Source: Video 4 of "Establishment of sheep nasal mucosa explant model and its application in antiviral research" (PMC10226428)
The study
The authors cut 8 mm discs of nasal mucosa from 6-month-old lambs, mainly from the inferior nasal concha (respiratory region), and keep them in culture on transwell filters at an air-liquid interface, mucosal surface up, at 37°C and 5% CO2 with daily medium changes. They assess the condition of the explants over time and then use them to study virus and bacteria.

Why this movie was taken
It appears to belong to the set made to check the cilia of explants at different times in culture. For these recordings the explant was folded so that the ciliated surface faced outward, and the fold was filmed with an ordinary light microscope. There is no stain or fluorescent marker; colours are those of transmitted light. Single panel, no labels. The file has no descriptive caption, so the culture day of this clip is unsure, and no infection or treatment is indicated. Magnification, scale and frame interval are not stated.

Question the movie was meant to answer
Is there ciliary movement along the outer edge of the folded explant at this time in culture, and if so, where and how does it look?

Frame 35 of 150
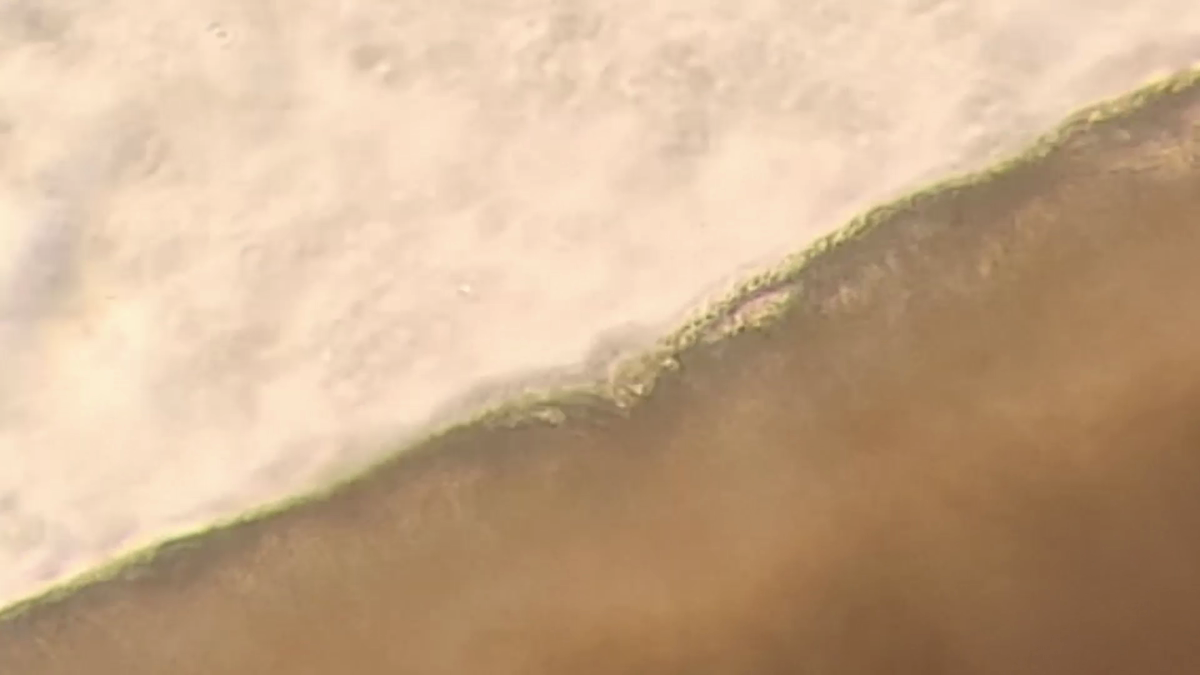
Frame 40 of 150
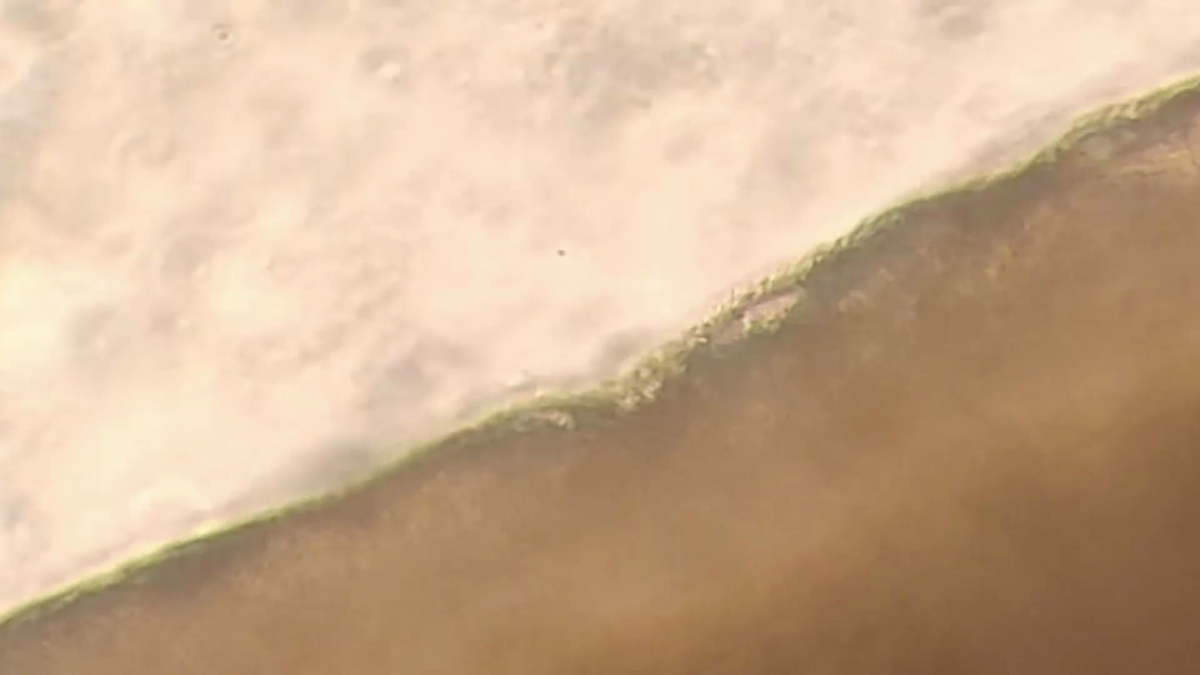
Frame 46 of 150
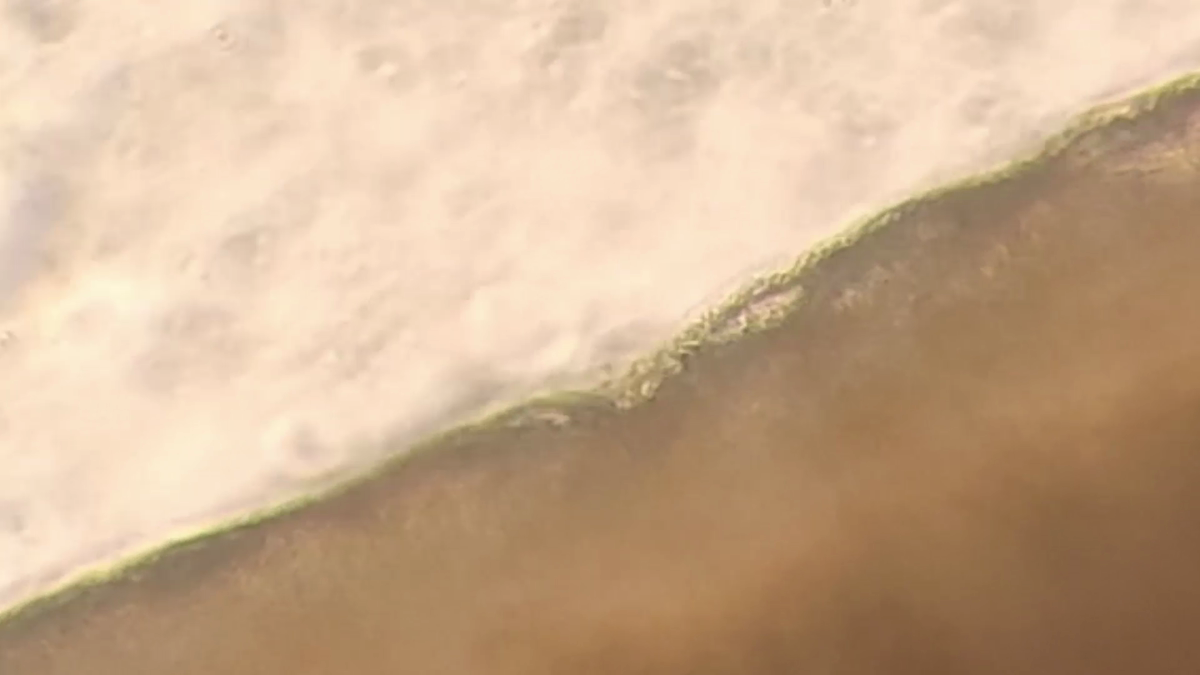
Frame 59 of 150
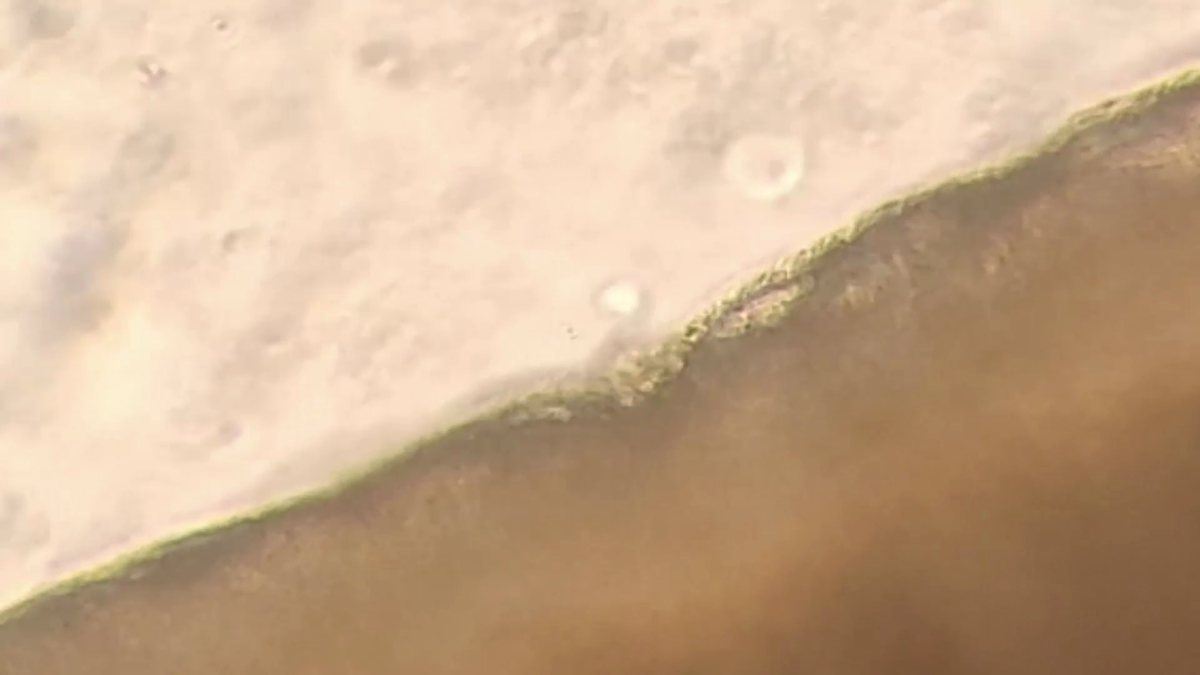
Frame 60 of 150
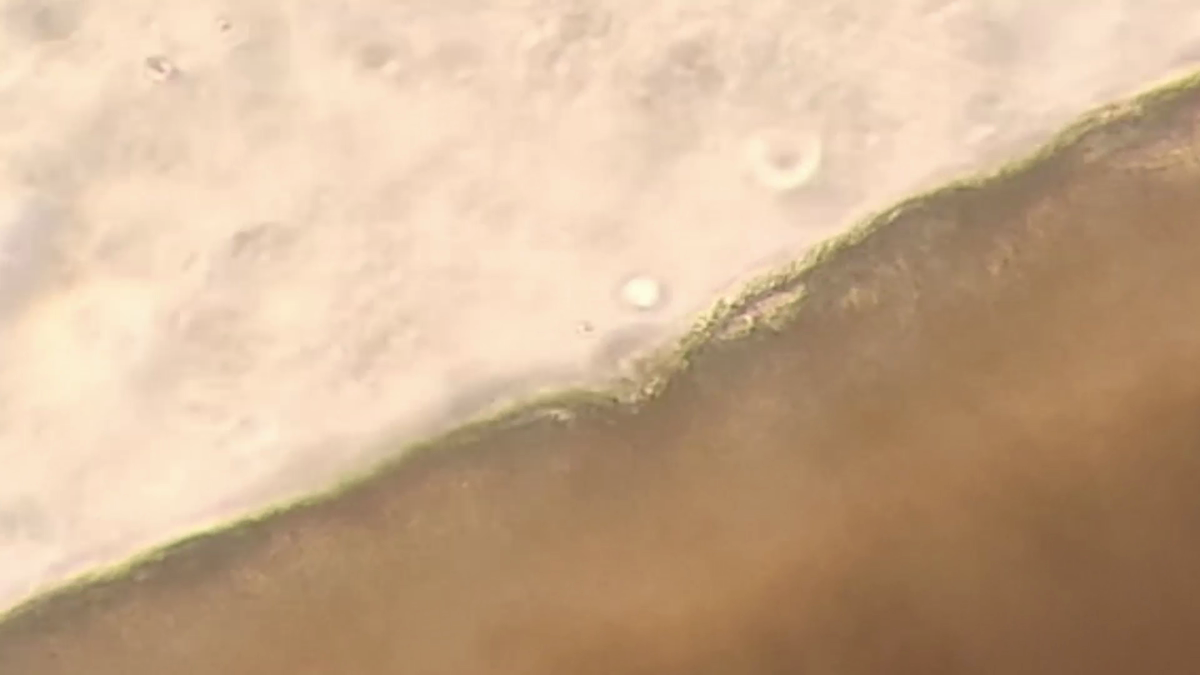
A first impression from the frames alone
Drifting bodies pass through focus in the same order, bright or ring-like first and dark later, so the current may be tilted or helical. The notes explain each contrast change separately as tumbling or refocusing. Across the clip the order repeats. The first ringed body goes from a wide ring to a bright disc (frames 52-60), to flat grey (64), to dark (69-73). The larger ring ahead of it shrinks to a compact bright body (52-73). The cluster's companion is bright at 73-77 and dark from 79. The small droplet is bright at 86 and dark at 90. Later border-skimming bodies are bright at 107 and 120-124, then dark at 111 and 128. Specks far from the tissue also go bright to dark (35-40 and 137-148). Tumbling should give a random order. A shared order suggests that all cross the focal plane in the same axial direction. Inference: cilia may push obliquely to the fold axis and drive fluid over or around the fold, so speeds in the image would underestimate the true flow. Sinking of dense bodies is the main alternative, but specks and large bodies would not be expected to sink equally fast. Some bodies are dark before they turn bright (about frames 46-52 and 98-103), which could be strong defocus but weakens a simple one-way reading.

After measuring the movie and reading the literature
Drifting debris mostly crosses focus one way
In one movie of cultured sheep nose lining, 9 of 10 drifting bodies that could be read changed from bright to dark in the same order, so debris there mostly crosses the microscope's focal plane in one direction, probably on a slightly tilted current whose cause is untested.

Debris beside the folded explant streams up and to the right along the ciliated edge. The tests that would settle the cause cannot be run here: no movie has stopped cilia, there is no focus series, and scale, frame rate and objective are unknown.

The order itself is real. I followed 13 bodies in strips centred on each one. Nine of the ten readable crossings go from ring or bright disc to dark and then blur; body J runs the other way and looks as if it tumbles. One more body only closes from ring to bright, and two are dark throughout. Apparent dark-first stages are the dark centres of wide rings. Contrast measurements support the reading in most cases. A strict automatic rule found only three of six true paths, but none of 13 replayed paths, so the signal is not noise although half the calls rest on the eye. Sharpness is steady during nearly all passages, and bodies at different stages share a frame. One body in each of four other movies, out of five opened, shows the same order.

By standard optics this means crossing the focal plane one way. In this movie rings shrink by 1.1-1.8 px per frame while bodies travel 22-28 px per frame, and a small speck switches about as fast as a large cell. That favours a tilted stream over sinking here, though the size argument rests mainly on two bodies. A later check went partly against a general tilt: far bodies in Videos 5, 8 and 2 close their rings much more slowly, with slope-to-speed ratios of 0.009-0.034 against 0.050-0.066. Sinking cannot be excluded for the slowest of those.

The wider interpretation is therefore only partly supported. For assumed apertures the tilt in Video 4 is about 9-18 degrees and speeds are low by 1-5%, up to 20% at a very small aperture. Helical flow rests on J alone. Oblique beating, a fold mounted off level and drift of the bath all remain possible, and a common direction in the informative movies makes mounting or gravity serious candidates.

The source paper reports only that cilia beat for about 11 days. The nearest opened work tracks beads in the plane of a nasal ciliated edge, and simulation already shows vertical ciliary transport. What remains is a modest caution and a free depth cue. Beads filmed at two focal planes, with cilia stopped and the explant turned over, would decide.

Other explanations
1. Sinking (about 18% as main cause; not excluded for far bodies in other movies). For: same order in 5 movies fits a fixed direction; the slow rings in Videos 5 and 8 (-0.24 and -0.15 px/frame) imply axial motion near what I estimate for a settling cell (0.3-0.5 px/frame if the cell is 10 micron and 30 frames/s, both assumed). Against, in Video 4: rings close 5-10 times faster, and the 3 px speck crosses about as fast as the 13 px cell.

2. Convection or whole-bath drift, or a fold mounted off level, rather than oblique beating (about 35%; compatible with a tilted stream). For: same image direction and order in the informative movies. Not testable without stopped cilia.

3. Tumbling (about 3% for the set; likely for J). Against: smooth concentric rings in round bodies and 9 of 10 in one order.

4. Focus drift (about 3%). Against: sharpness steady; at frame 64 A is already dark while B is still a ring. Still dust is a weak control.

5. Helical or over-the-fold circulation (about 8%). For: J, 1 body, runs reversed far from the edge. Against: J is irregular; H and L, also away from the edge, run the usual order.

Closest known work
Nearest: PMC5510807 (passages opened), beads tracked beside human nasal ciliated edges. Same: side-on edge and particles as flow tracers. Differs: two-dimensional model, straight tracks near essentially vertical surfaces; no focus-crossing order in the passages read. What is left as new is only the shared bright-to-dark order of natural debris at a folded sheep explant.

PMC12566158 (passages opened): mouse trachea side-on with 1 micron beads for cilia-generated flow; no axial analysis in the passages read.

PMC12779159 (passages opened): simulation with vertical mixing and swirls over cilia; three-dimensional ciliary flow is therefore already expected.

PMC3104330 (abstract only): depth tracking from multi-focal images; related method.

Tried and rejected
A constant tilt in all movies: rejected, since slope/speed ratios range from 0.009 to 0.066. A fully automatic order test: 3 of 6 true paths found, 0 of 13 replayed paths, so too insensitive to replace reading the strips. Whole-frame registration gave near-zero shifts even across the jolt, so it was not used. A supposed companion of J was still dust. Edge gradient did not change steadily along the fold, so it does not reveal fold tilt. The tracker fails at the tissue edge (A after 68, G), and mis-centres D at 76-78; those were read by eye. A check returned nothing and was rerun. Searches found no direct report.

